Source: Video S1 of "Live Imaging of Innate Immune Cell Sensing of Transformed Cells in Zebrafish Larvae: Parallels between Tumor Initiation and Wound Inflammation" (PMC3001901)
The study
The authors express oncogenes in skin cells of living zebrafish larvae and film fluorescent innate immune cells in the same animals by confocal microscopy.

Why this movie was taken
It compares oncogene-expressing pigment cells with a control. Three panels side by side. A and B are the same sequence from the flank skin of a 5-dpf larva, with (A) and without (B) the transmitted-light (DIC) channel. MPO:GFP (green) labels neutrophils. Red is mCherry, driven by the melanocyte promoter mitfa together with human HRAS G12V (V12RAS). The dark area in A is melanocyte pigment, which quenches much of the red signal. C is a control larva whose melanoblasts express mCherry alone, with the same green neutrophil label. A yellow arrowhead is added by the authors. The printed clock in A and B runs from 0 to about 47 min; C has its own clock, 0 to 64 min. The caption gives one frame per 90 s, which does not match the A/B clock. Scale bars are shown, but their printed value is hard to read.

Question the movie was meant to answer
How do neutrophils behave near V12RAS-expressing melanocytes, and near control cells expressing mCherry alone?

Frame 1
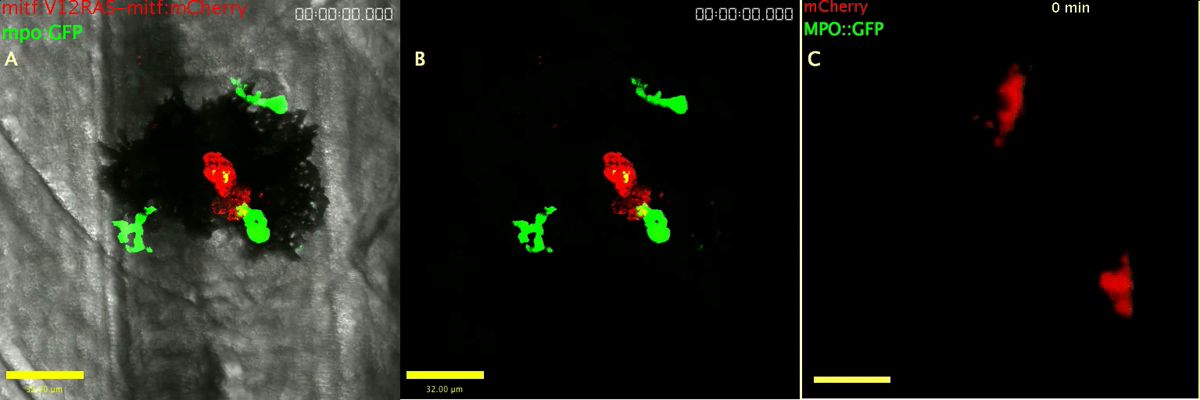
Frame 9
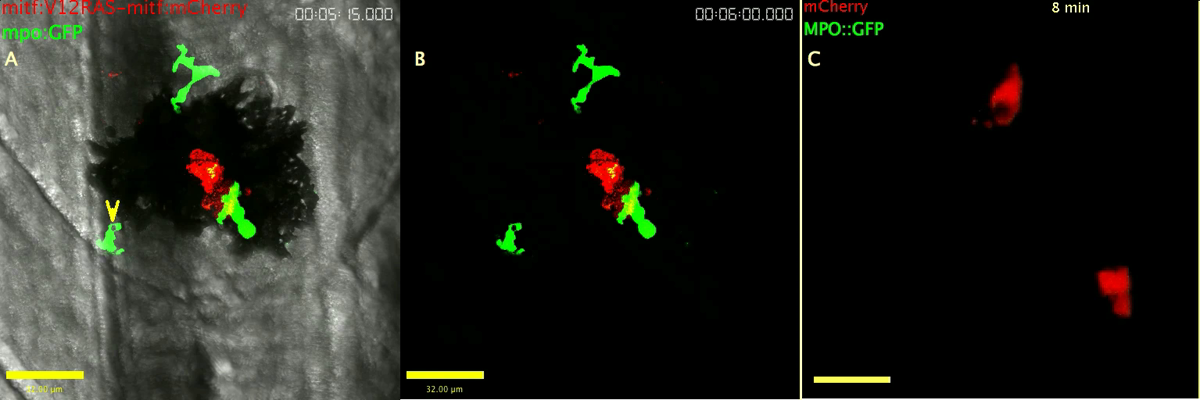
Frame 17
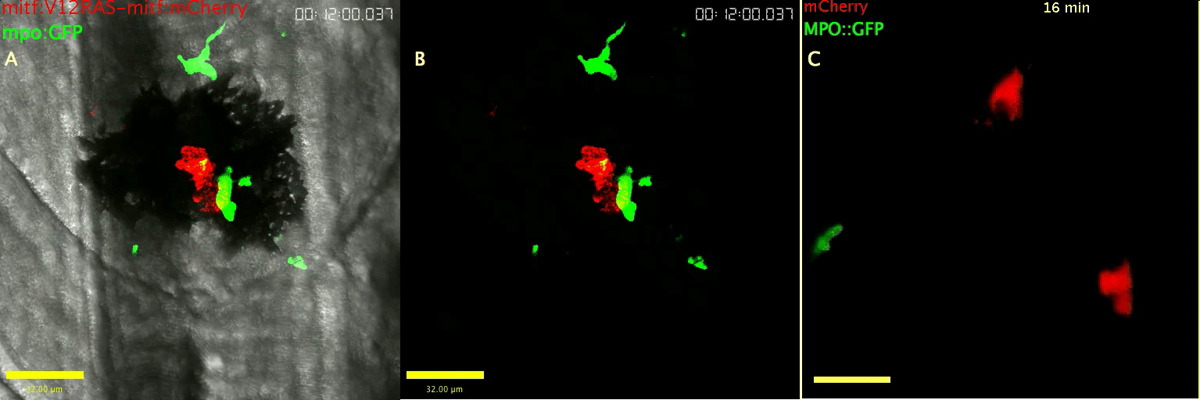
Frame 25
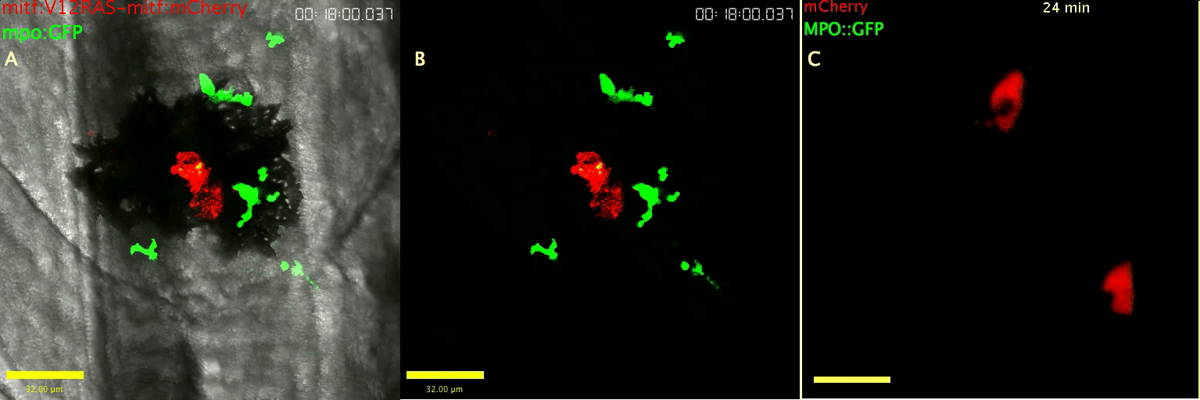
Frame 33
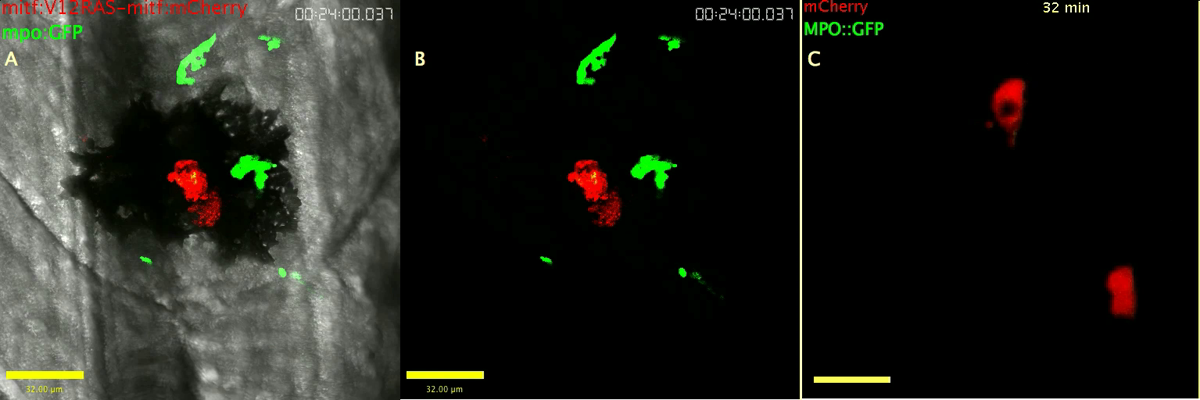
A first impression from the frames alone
A faint mCherry-positive cluster travels tens of micrometres toward the melanocyte and stops beside its pigment projection. Seen: a small cluster of weak mCherry puncta starts well outside the pigment. Relative to the bright mCherry body, which removes tissue drift, it moves roughly 30 µm (if the bar is 32 µm) by about frames 25-28. It then stays next to the lateral pigment projection, near a small dark body, until it fades. A second, even fainter mCherry speck at the pigment edge keeps its place, so drift alone cannot explain the movement. None of the notes follow this cluster, and it has no GFP. Inference: it could be mCherry debris carried by an unlabelled phagocyte such as a macrophage, because MPO:GFP marks mainly neutrophils. It could also be a weakly expressing V12RAS cell or fragment, or an autofluorescent cell. If a macrophage is returning with clone material, clearance or sampling may be happening outside the labelled population.

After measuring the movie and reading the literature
Red specks crawl to a RAS-expressing pigment cell
In one fish larva, one tiny group of red specks with no detectable neutrophil label crawled about 32 micrometres through the skin and parked beside a RAS-expressing pigment cell; it may be swallowed pigment-cell debris inside an unlabelled macrophage, but no carrier cell was seen.

The carrier cell was never seen, and the tests that would identify it (a macrophage or membrane marker, a spectrum of the red signal, raw green data) cannot be run on this compressed movie. What is firm is the movement. One group of weak red puncta, of three followed on the left side of one V12RAS larva, travelled; it was detected in every frame from 1 to 46. Skin under its track shifted about 17 px by frame 28 while the cluster moved about 90. Corrected for drift it covered about 32 µm, then held its place against the melanocyte within about 2 µm until it faded. A third reference gave 8.5 µm for that stop, but its tracker was pinned near the frame edge.

Two details of the first reading need changing. The second speck was not fixed; it shifted 8-9 µm after frame 16. And the cluster first ran sideways, slightly away from the pigment, then down a band of skin to the lateral projection, ending about 7 µm from the pigment edge but 47 µm from the red core. Attraction to the clone is untested.

The puncta rearrange from a row to a file to a compact spot, as vesicles in a crawling cell might. No cell-shaped GFP surrounds them, and labelled neutrophils were at least 28 µm away in sampled frames. Debris inside an unlabelled macrophage is therefore my best guess, about 60%. Several measurements weaken it. The cluster and its ring are slightly greener than clone and background. The puncta are small, and the paper ties small fragments to neutrophils. Speed, 0.027-0.055 µm/s depending on which frame interval is right, suits the paper's macrophages (0.057), but a neutrophil beside this clone was as slow. A moving spot under a macrophage-coloured arrow in Video S6A occurs without mCherry melanocytes, though it is much greener.

The source paper already makes the main point. Figure 5G,H shows, in fixed larvae with this construct, mCherry debris inside L-plastin-positive, MPO-negative cells, and the text calls macrophages the main phagocytes. Figure 1B is an unmarked still of this movie. I found no description of the moving cluster. Related work shows live debris uptake and vesicle relay by macrophages.

So this is one live event that probably belongs to a known process. What is left as new is only its path and stop. A return of loaded macrophages to the clone would need more events and a macrophage reporter.

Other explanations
1. Autofluorescent or other cargo (not melanocyte mCherry) in a migrating leukocyte, 17%. For: S6A, a larva without mitfa:mCherry, has a moving spot under a macrophage-coloured arrow; the cluster is slightly greener than the clone. Against: the S6A spot is far greener (R 80-120, G 44-75 in mixed detections).
2. MPO:GFP neutrophil carrying debris, dim or clipped in green, 10%. For: small fragments are typical of neutrophils in the paper; slow neutrophil in this movie; clipping. Against: labelled neutrophils in the same frames are saturated green.
3. Weakly expressing melanoblast, V12RAS cell or fragment, 9%. For: mitfa labels melanoblasts. Against: separate rearranging puncta with no filled outline; over 1.5 µm/min is fast for a pigment cell (inference, not tested); panel C cells are large and filled.
4. Airineme-like vesicle pulled by a macrophage, 3%. For: relay between zebrafish pigment cells is described. Against: no filament seen; pattern-forming fish.
5. Drift, sliding tissue or noise, 1%. Against: checks. The speck's own shift shows that some material does move locally, so I relied on DIC.

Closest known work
Nearest: PMC3001901 (source, opened): same construct and line, mCherry debris in MPO-negative macrophages. Left as new: only the live path and stop of one such cluster, with the carrier unseen.
PMC3398414 (opened, passages): macrophages engulf transformed-cell debris live under a COX-2 inhibitor; cargo not followed toward a clone in what I read.
PMC5963855 (opened, passages): RAS melanocyte model; cites the source paper for phagocytosis.
PMC7479939 (opened, passages): airineme review; macrophages carry xanthoblast vesicles to melanophores, without oncogene.
PMC6557185 (opened): commentary on macrophage-to-melanoma cytoplasm transfer, the opposite direction.
PMC12403131 (opened, passages): melanocytes draw macrophages to larval skin by Cxcl12; no debris transport.
PMC11377571 (search opening only): melanosomes engulfed by macrophages.

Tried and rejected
Drift or sliding tissue: rejected with DIC patches and a synthetic-shift control. Noise: rejected by continuity. Whole-field bleaching for the fade: not supported. Red speck as fixed reference: rejected. Speed as proof of a macrophage: rejected, a neutrophil here is as slow. GFP outline: none found, but weak test. S6A automatic track: unreliable, detections mixed with arrows and text. A check ended in a script error after one patch; a check repeated it.

